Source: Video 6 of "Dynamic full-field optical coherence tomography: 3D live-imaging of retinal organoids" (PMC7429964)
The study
The authors grow retinal organoids from human induced pluripotent stem cells and image them alive with dynamic full-field OCT (D-FFOCT), which makes contrast from temporal fluctuations of back-scattered light caused by motion inside cells.

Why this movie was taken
It shows the faster, real-time version of the method on a day-147 organoid, kept near 37 °C; no treatment is mentioned. No dye or label is shown: blue codes slow, green medium and red fast fluctuations, and brightness follows their strength; this version is noise-sensitive and not quantitative. Each image is one optical section. The movie opens on a wide view (5 s resolution, scale bar 20 µm) and ends on three enlarged areas side by side (1 s resolution, scale bars 10 µm), labelled by the authors "Dying state nucleus" (left, red frame), "G0/G1 state nucleus" (middle, green) and "M state nucleus" (right, blue). Clocks are in seconds: 0 in the first frame, 995 in the last; the enlargements may replay the same period. The paper describes a rosette of retinal cells in a day-147 organoid; that this is the same field is likely but not stated.

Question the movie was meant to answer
What can be seen moving or changing in cells and nuclei of a living organoid over seconds to minutes, without labels?

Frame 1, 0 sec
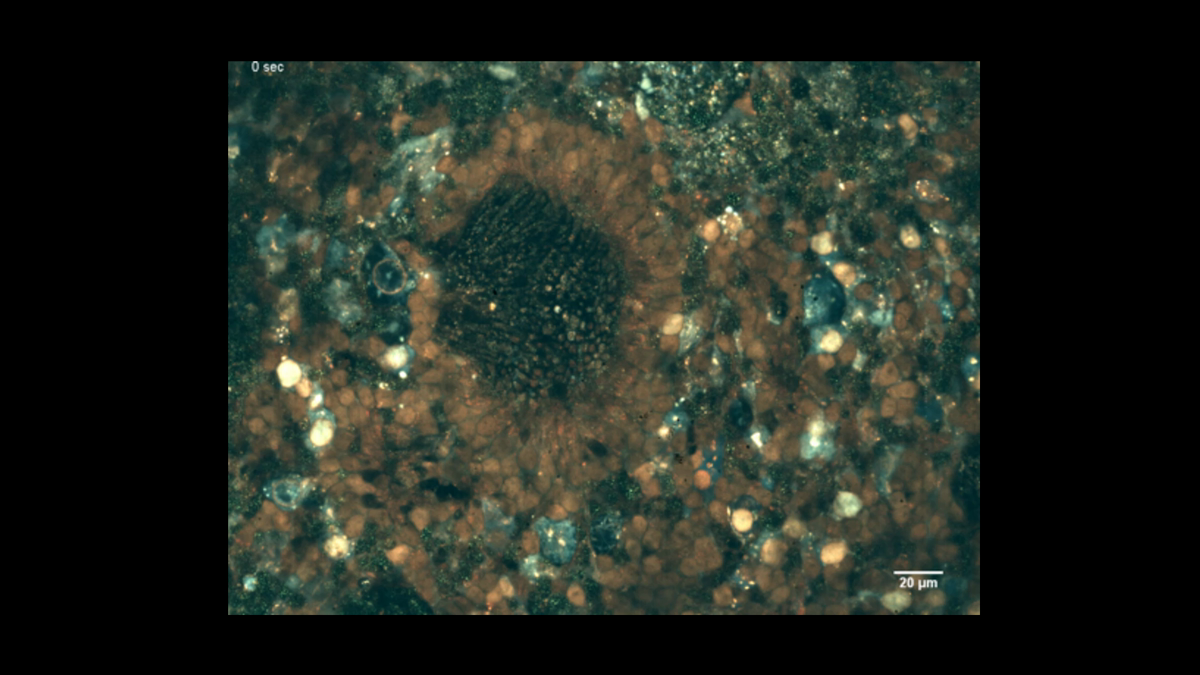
This is living neural retina grown from human stem cells. By day 147, such organoids typically contain photoreceptor precursors, other retinal neurons and Müller glia, with few dividing progenitors left. Contrast comes from motion inside the cells: organelles and macromolecules jostled by diffusion, ATP-driven transport and cytoskeletal work, so each cell's signal reflects its internal activity. The recording asks what changes in these cells and nuclei over seconds to minutes.

In this section the tissue is organised around a rosette, a curled patch of epithelium-like retina. Elongated cells pack radially around a core whose weak signal is broken by fine streaks and dots, probably apical processes or early photoreceptor segments projecting inward; their identity cannot be proven without a label. The rosette wall and many rounded profiles beyond it, probably nuclei or cell bodies, share a moderate, relatively fast fluctuation, suggesting a broadly similar internal state.

Scattered among them, compact round bodies fluctuate much more strongly. They may be stressed, dying or dividing cells, which one frame cannot separate. A few larger cells with slower dynamics, including one beside the rosette with a ring-like interior, could be degenerating or a different cell type. Speckled patches between cells probably contain neurites and small organelles. The tissue is thus heterogeneous; whether it is changing needs later frames.

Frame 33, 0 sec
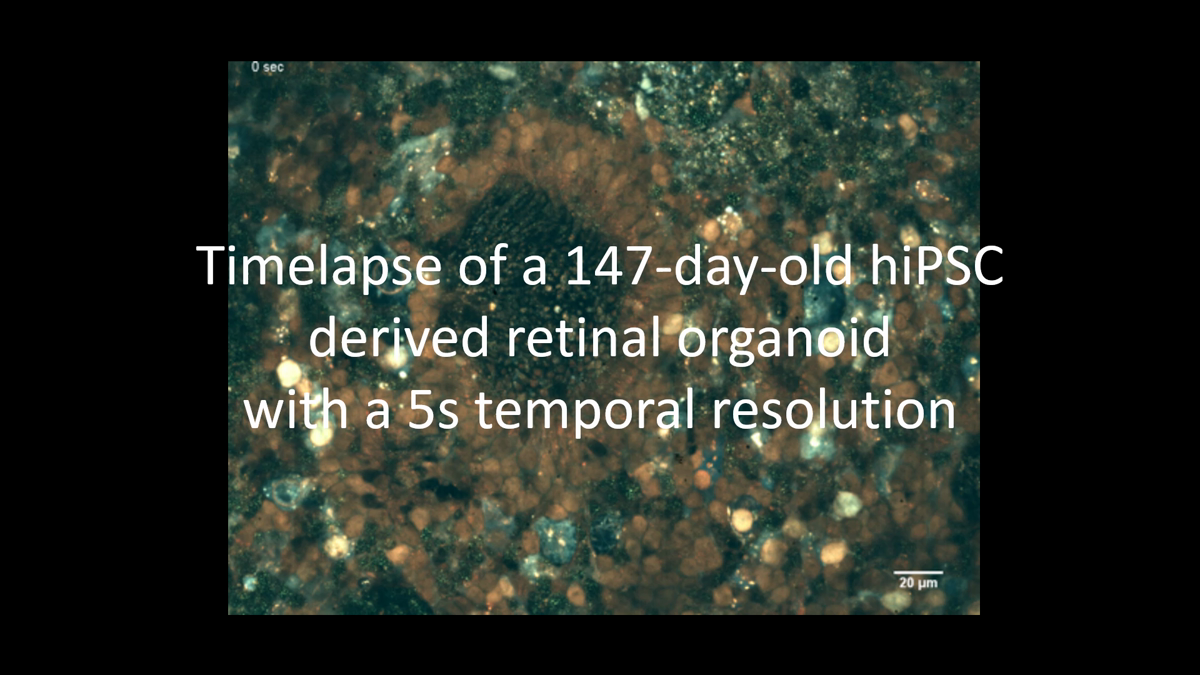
No biological time has passed: the clock still reads 0 sec and the same tissue image is held under a title, so the rosette, the strongly fluctuating round bodies and the slower large cells are unchanged because this is a single moment, which says nothing about how stable they are.

The stated 5 s resolution does set what the cells can reveal next. Motions quicker than that, such as organelle jostling and short transport runs, are mostly folded into each cell's fluctuation signal. Slower processes, such as nuclear swelling or condensation, process remodelling or organelle clusters drifting through the cytoplasm, should appear as differences between successive images. The strongly fluctuating round bodies will be the ones to follow: changes in their outline or internal dynamics could help separate dying from dividing cells.

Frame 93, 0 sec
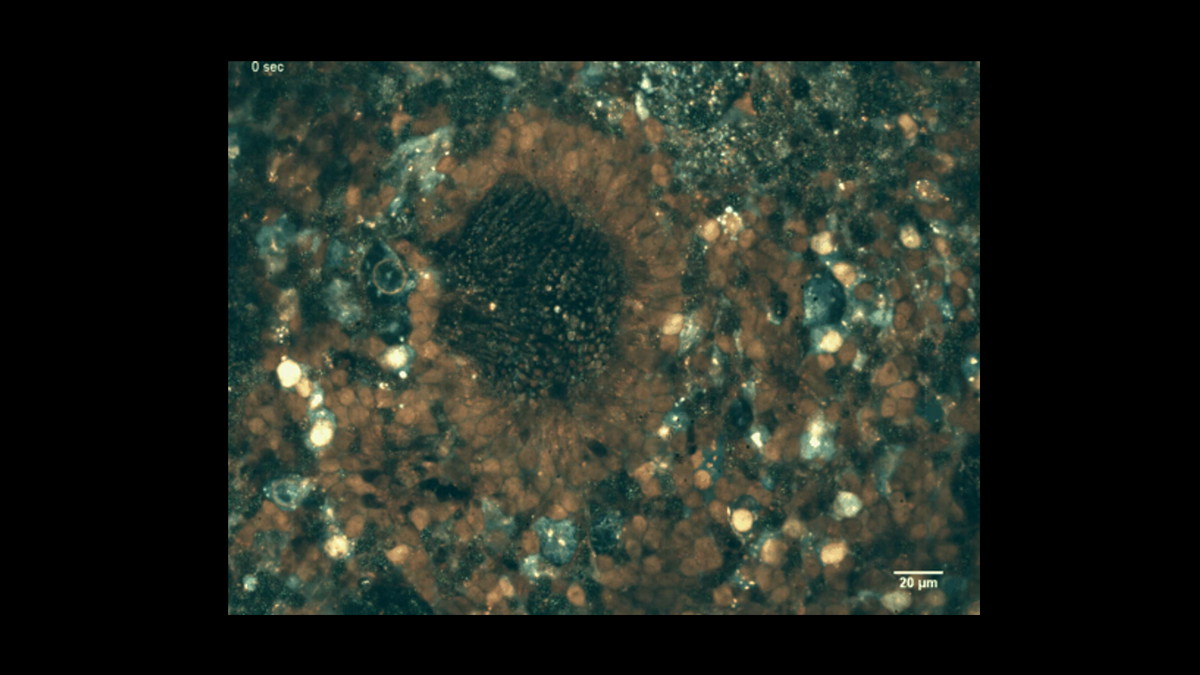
The tissue has not advanced: the clock still reads 0 sec and only the title has gone, so nothing can yet be said about change. The unobstructed rosette does sharpen one earlier inference. Its core contains fine radial streaks along part of its edge and separate dots toward the middle and the opposite side. This is what one optical section would give if thin processes from the wall cells were cut lengthwise in one place and crosswise in another, which supports inward-projecting apical processes or early photoreceptor segments, though small organelles or debris could add some dots. The core's weak signal suggests little moving, scattering material between them.

Several large slow cells beyond the wall hold small, strongly fluctuating inclusions. These could be vesicles in degenerating cells or material engulfed by neighbours, possibly Müller glia. Whether the inclusions move or persist may help decide.

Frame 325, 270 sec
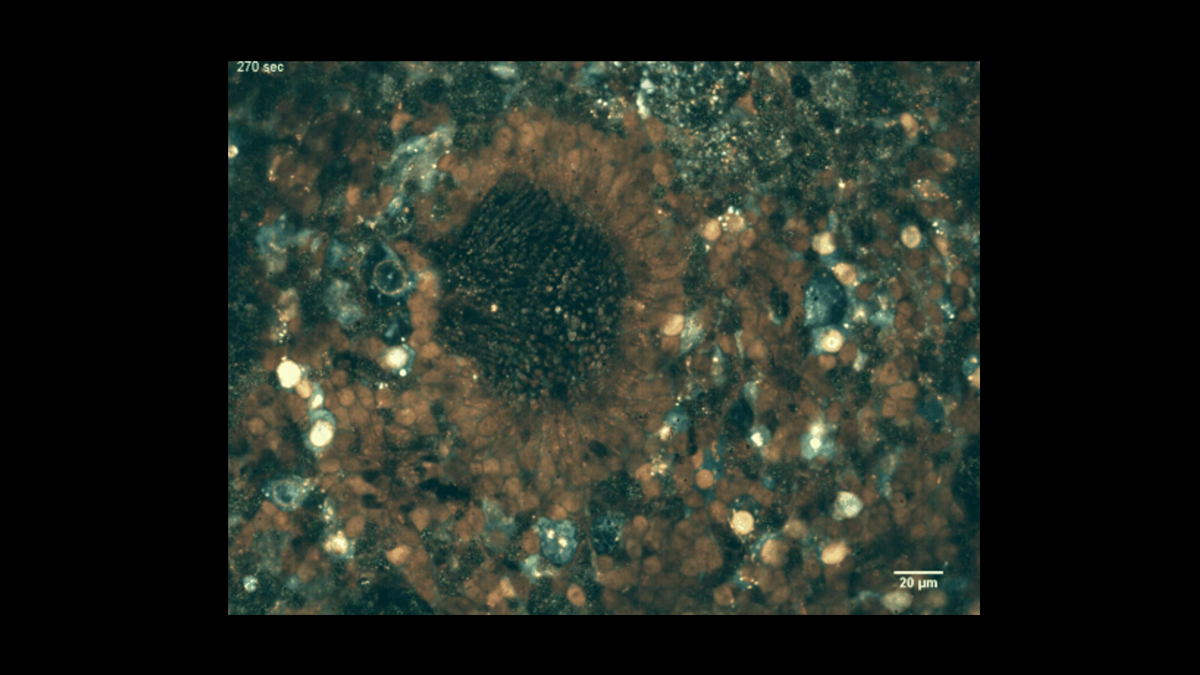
Over four and a half minutes the retinal tissue keeps its architecture while material inside some cells rearranges. The rosette wall cells and the main streaks and dots of the core keep their neighbours, as expected for cells held by junctions and for anchored apical processes. The tissue as a whole creeps smoothly and unevenly, by up to about 0.5 µm, probably as it relaxes or settles.

The inclusions I flagged earlier do move. In a slow cell between the rosette and the far clusters, small, strongly fluctuating granules regroup within tens of seconds, shift away from the neighbouring round nucleus after about 150 s, and are still in the section at 270 s. Mobile vesicles or organelles would explain this; whether they were engulfed remains open.

The strongly fluctuating bodies neither split nor fragment, but some change. An elongated one inside another slow cell goes from tapered to two-lobed to blocky between about 115 and 190 s, and a round one beside the large slow cell gains a target-like interior. Chromatin or organelle rearrangement, or a slight shift through the section, could do this. Four minutes without division does not exclude mitosis.

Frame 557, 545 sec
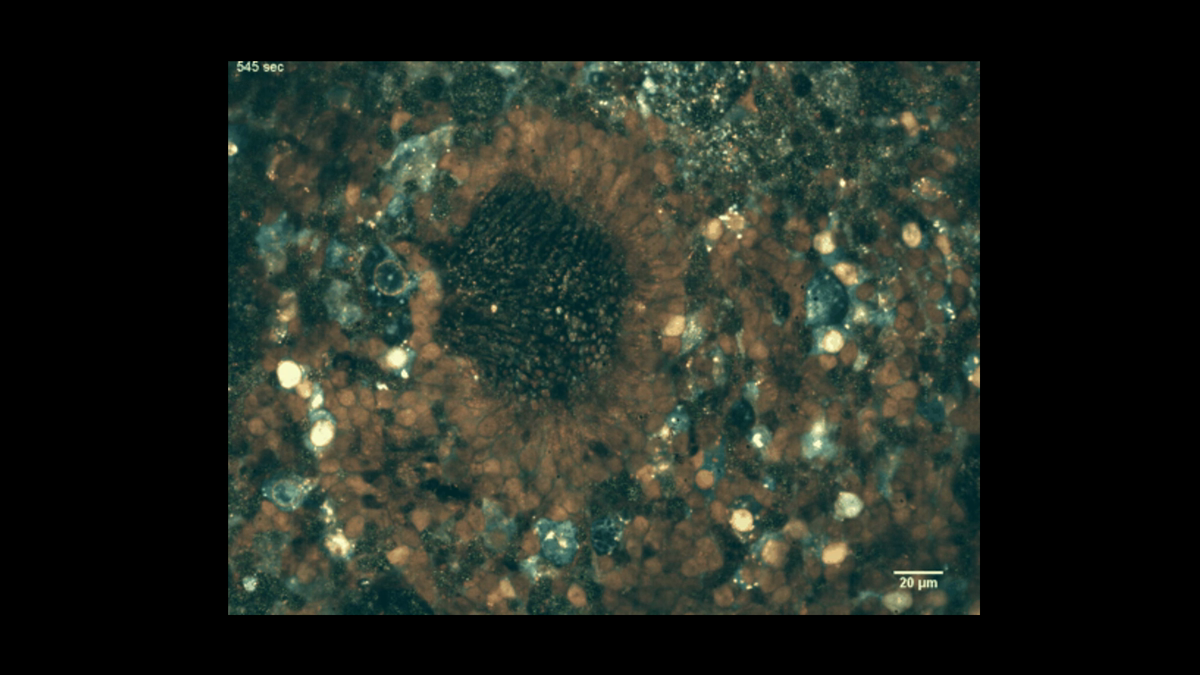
The retinal tissue keeps its architecture for a second four and a half minutes, while rapid change stays confined to individual cells. The rosette wall and core contents keep their arrangement, so the core is not drifting freely; the slow, uneven creep of the whole tissue continues and reaches about 1 µm above the rosette.

The clearest remodelling is in scattered, strongly active cells. One pale cell beyond the rosette loses more than half of its intense central area, mostly between about 360 and 430 s, while its slower surroundings persist; its contents may be dispersing, becoming less mobile or leaving the section. The elongated active body in a slow cell nearer the rosette becomes more kidney-shaped without splitting, which could be an organelle cluster rearranging, a stressed cell, or slight movement through the section.

Inside the large slow cell, a small active granule brightens on the rosette-facing side, so its interior is still mobile despite its slow overall dynamics. Its most distinct dark spot stays fixed while the tissue creeps past, so it is an optical mark rather than a vacuole. No division is visible, but nine minutes is short relative to mitosis.

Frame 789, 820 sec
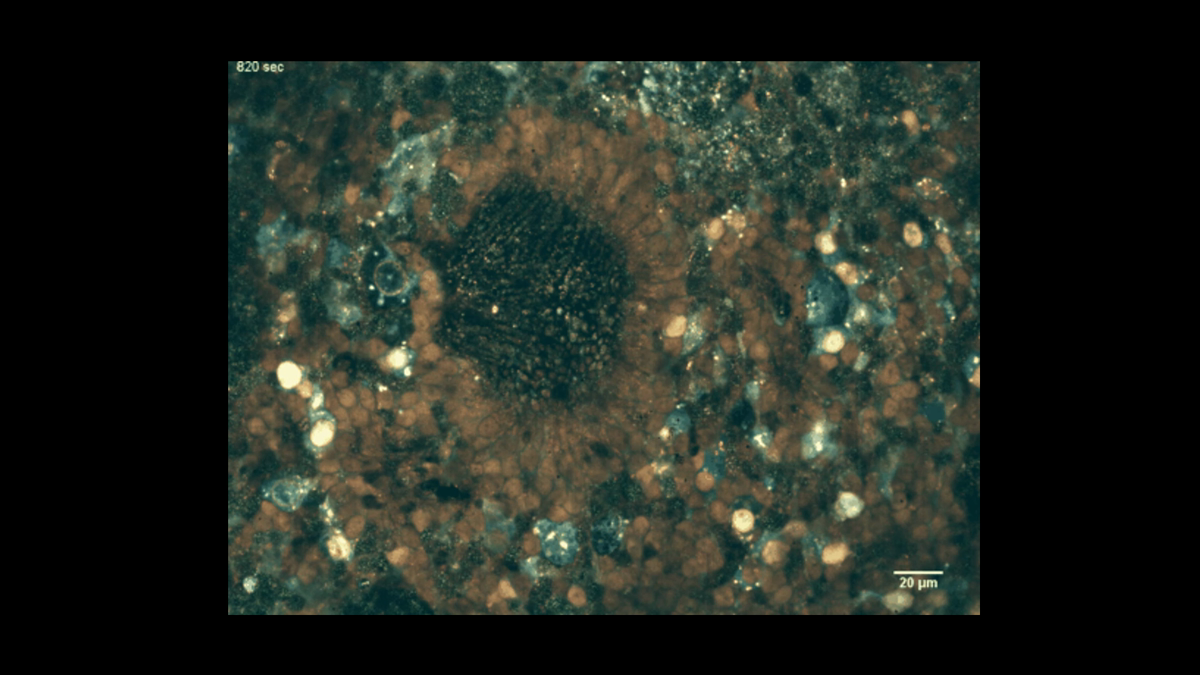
The retinal tissue is still structurally quiet apart from its slow creep, and the turnover again lies inside individual cells. In the big slow cell among the round bodies beyond the rosette, a strongly fluctuating granule brightens at the rosette-facing edge by about 600 s and then moves inward by 1–2 µm, while a second stands out behind it by 780 s. Moving vesicles or organelles would explain this. The ring-containing cell beside the rosette keeps its ring, but discrete granules brighten around it. Such trafficking would suit a phagocytic or degenerating cell, or an ordinary neuron with active transport; none is shown.

The pale cell that had lost its central signal regains part of it around 760–785 s and then dims again, so the loss looks more like redistribution than steady shutdown. The elongated active body nearer the rosette narrows to a thin bar by about 785 s without breaking. Most round bodies keep their size and place without splitting or fragmenting; if some are dying, they are in a slow or stalled phase. The rosette wall and core processes keep their arrangement.

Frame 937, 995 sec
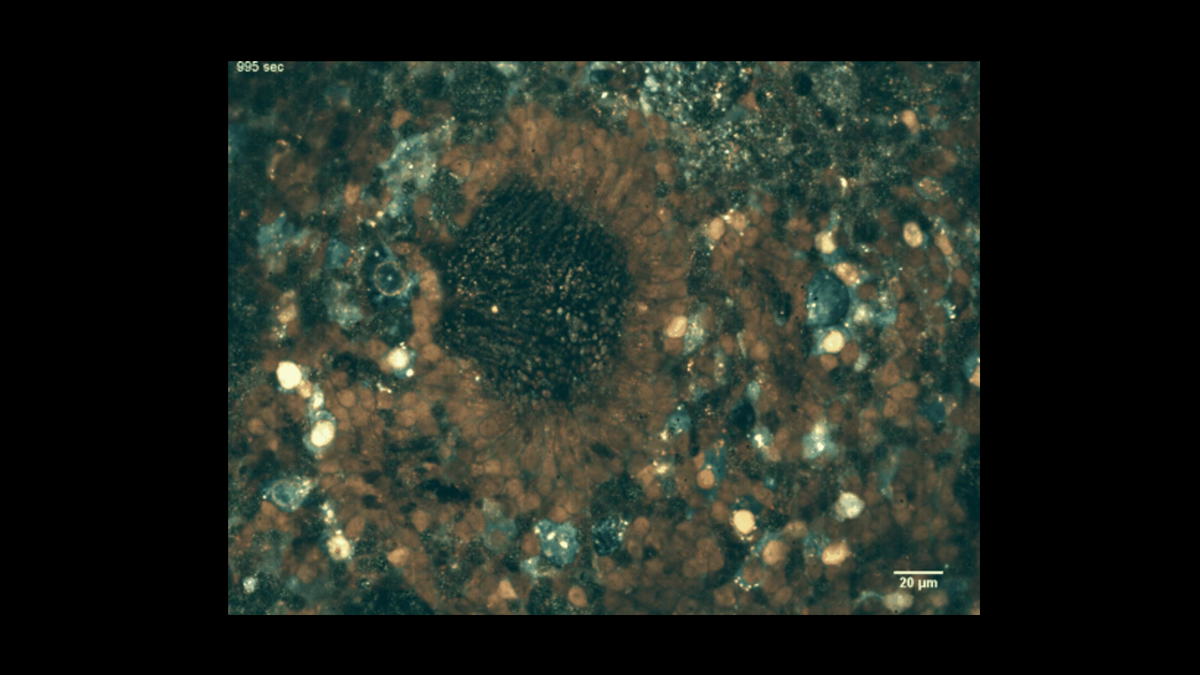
The retina ends this wide recording, after about sixteen and a half minutes, with its architecture intact but slightly displaced: the tissue has crept unevenly, by less than half a micrometre at one flank and about 2 µm above the rosette. Because neighbours stay together, this is probably slow relaxation or settling rather than cell migration.

In the large slow cell among the round bodies, the two active granules on the rosette-facing side now hold their places and brightness, so their earlier movement has paused. In the ring-containing cell beside the rosette, one large granule under the ring is intense around 910–960 s and almost gone by 995 s, and fewer granules remain around it, while the ring itself is unchanged. The cytoplasm is therefore being rearranged without visible breakdown of the nucleus; passage through the section or a loss of internal motion would look alike.

The strongly fluctuating round bodies still neither split nor fragment, and the pale cell keeps its active spot. Persistent strong activity alone cannot distinguish dying from dividing cells; internal nuclear detail is needed. The rosette wall and core keep their arrangement.

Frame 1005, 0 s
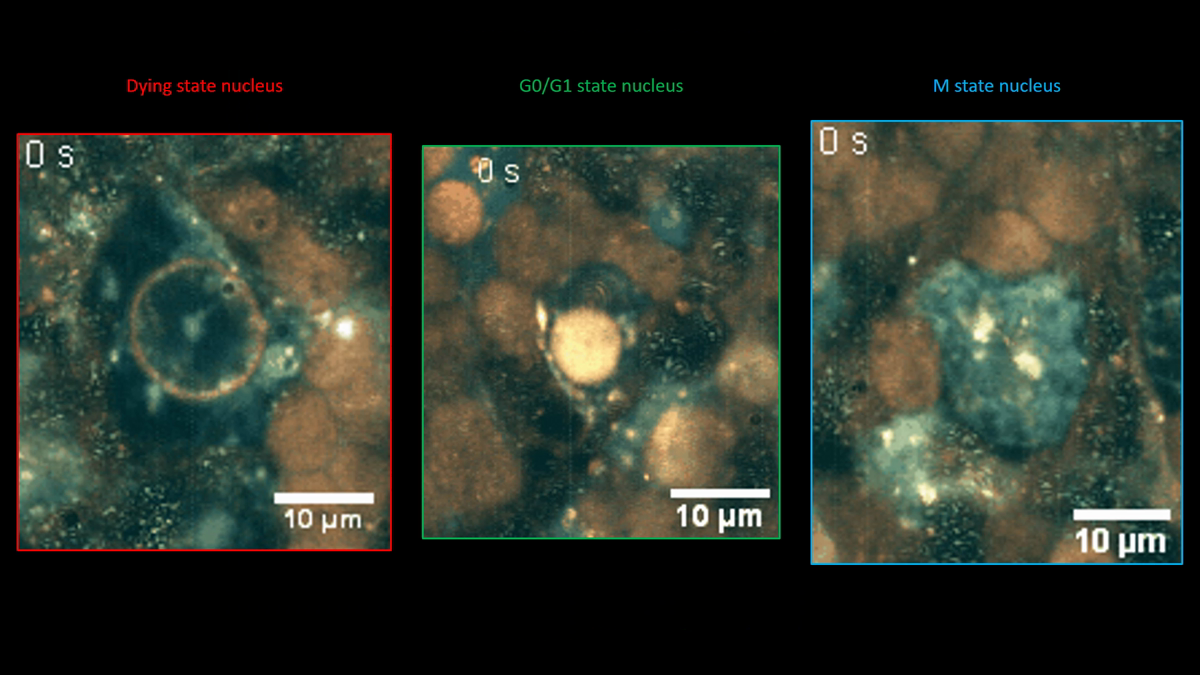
No new biological time is shown: the clock returns to 0 s, and the three enlarged cells come from the section at the start of the recording. The nucleus labelled dying belongs to the ring-containing cell beside the rosette. Its ring, about 13 µm across, is probably the nuclear envelope or peripheral chromatin, still fluctuating while the interior is weak and slow apart from a few spots. That fits a nucleus losing internal transport.

The labelled G0/G1 nucleus is compact, about 7 µm, smooth and evenly active, with small granules around it. If that label is right, I was too narrow earlier in treating strongly active bodies as only stressed, dying or dividing.

The labelled M cell is large and irregular, with no nuclear rim and two compact, strongly active clusters in slower material, with part of a thin strand between them. These may be condensed chromosomes after envelope breakdown, but organelle clusters remain possible. Retinal progenitors normally divide at the apical surface (PMC2791877), and dividing organoid progenitors seen with this method were rounded and close to the rosette lumen (PMC10539404). This cell lies tens of micrometres from the core, which weakens the mitotic reading.

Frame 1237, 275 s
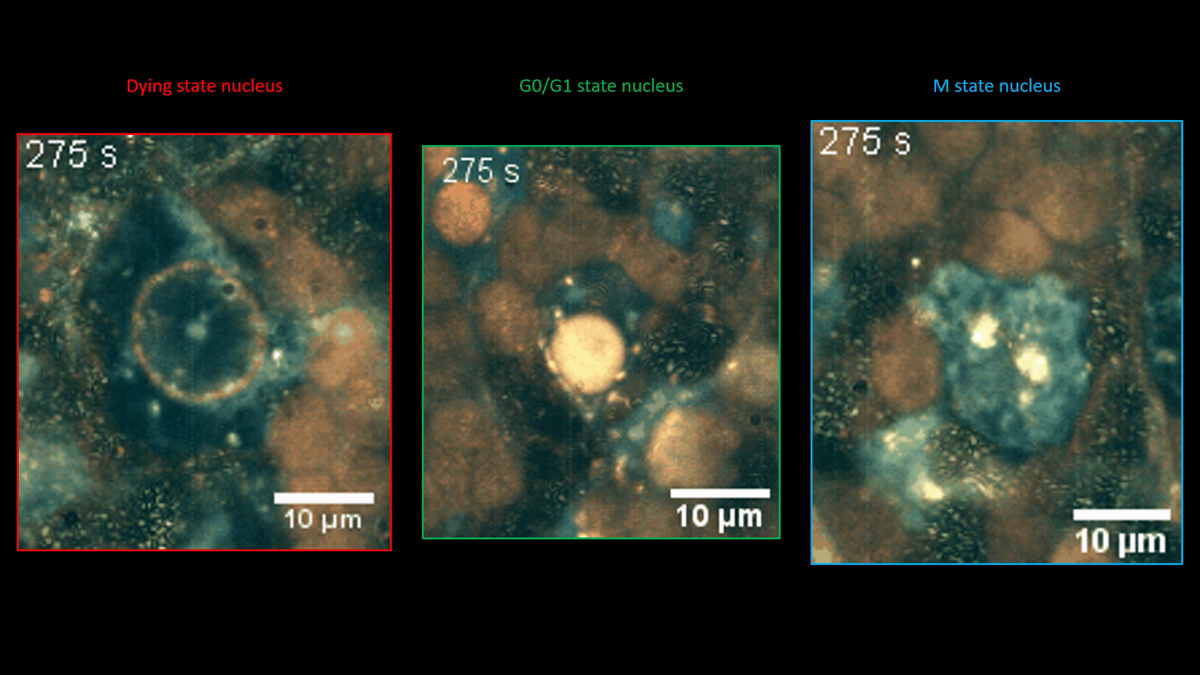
The three cells keep their nuclear layouts for four and a half minutes, and most of the movement is in the cytoplasm. Around the labelled G0/G1 nucleus, bright granules rearrange repeatedly within tens of seconds, while the nucleus stays round, similar in size and strongly active. Small organelles such as mitochondria or vesicles, carried or jostled in a thin cytoplasmic shell, would probably do this. Within the nuclear outline a faint darker patch travels from one side to the opposite one between about 60 and 240 s; it could be a nucleolus in a turning nucleus, or an organelle passing over it.

The labelled dying nucleus neither collapses nor fragments. Its ring and central spot keep their appearance while granules outside the ring change. The spot could be a nucleolus or residual chromatin, so a large, quiet neuronal nucleus remains an alternative to dying.

In the labelled M cell, the two clusters change shape and end larger and rounder, but stay about 6 µm apart, with fragments of a thin strand between them. Anaphase chromosomes usually separate by several micrometres within minutes, so ongoing anaphase is unlikely; an earlier or stalled mitotic stage, or non-chromosomal clusters, remain possible.

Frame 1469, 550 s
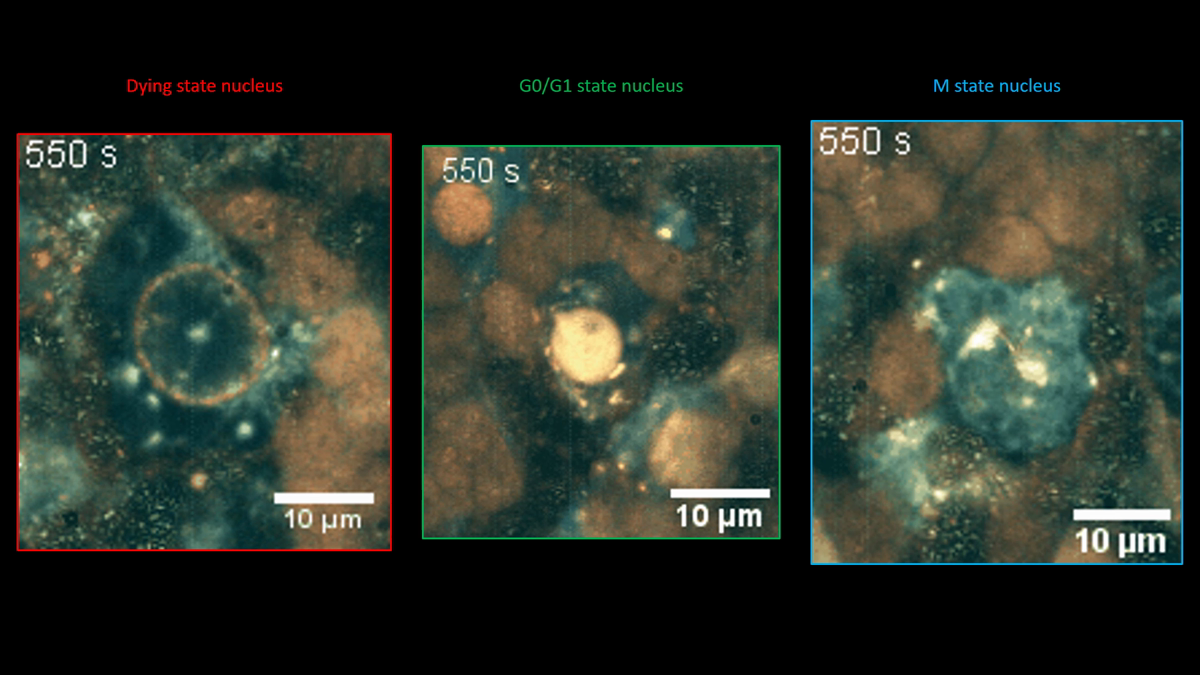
The labelled M cell reshapes its two active clusters without separating them. They go from rounded to more angular, mostly after about 400 s, and the thin strand between them, fragmentary before, becomes continuous and is strongest after about 500 s, while their spacing stays near 6 µm. A chromatin bridge could look like this, but so could an elongated organelle or vesicles along a cytoskeletal track. With the cell neither rounded, elongating nor furrowing, nine minutes of stable spacing further weakens anaphase and leaves mitosis unproven; by comparison, a progenitor in a younger organoid passed from prometaphase through anaphase to telophase within 16 minutes (PMC10539404).

The labelled dying cell keeps its ring and central spot, while granules in the surrounding cytoplasm become more prominent, especially on the side away from its bright neighbours. Organelles there are therefore still moving or entering the section, so the cell is not inert even if it is failing.

The labelled G0/G1 nucleus stays compact and strongly active as its perinuclear granules keep rearranging. Its edge now looks angular on one side, probably where a granule abuts it. The darker patch inside fades after about 260 s and is clear again from about 525 s, so it comes and goes rather than marking lasting chromatin reorganisation.

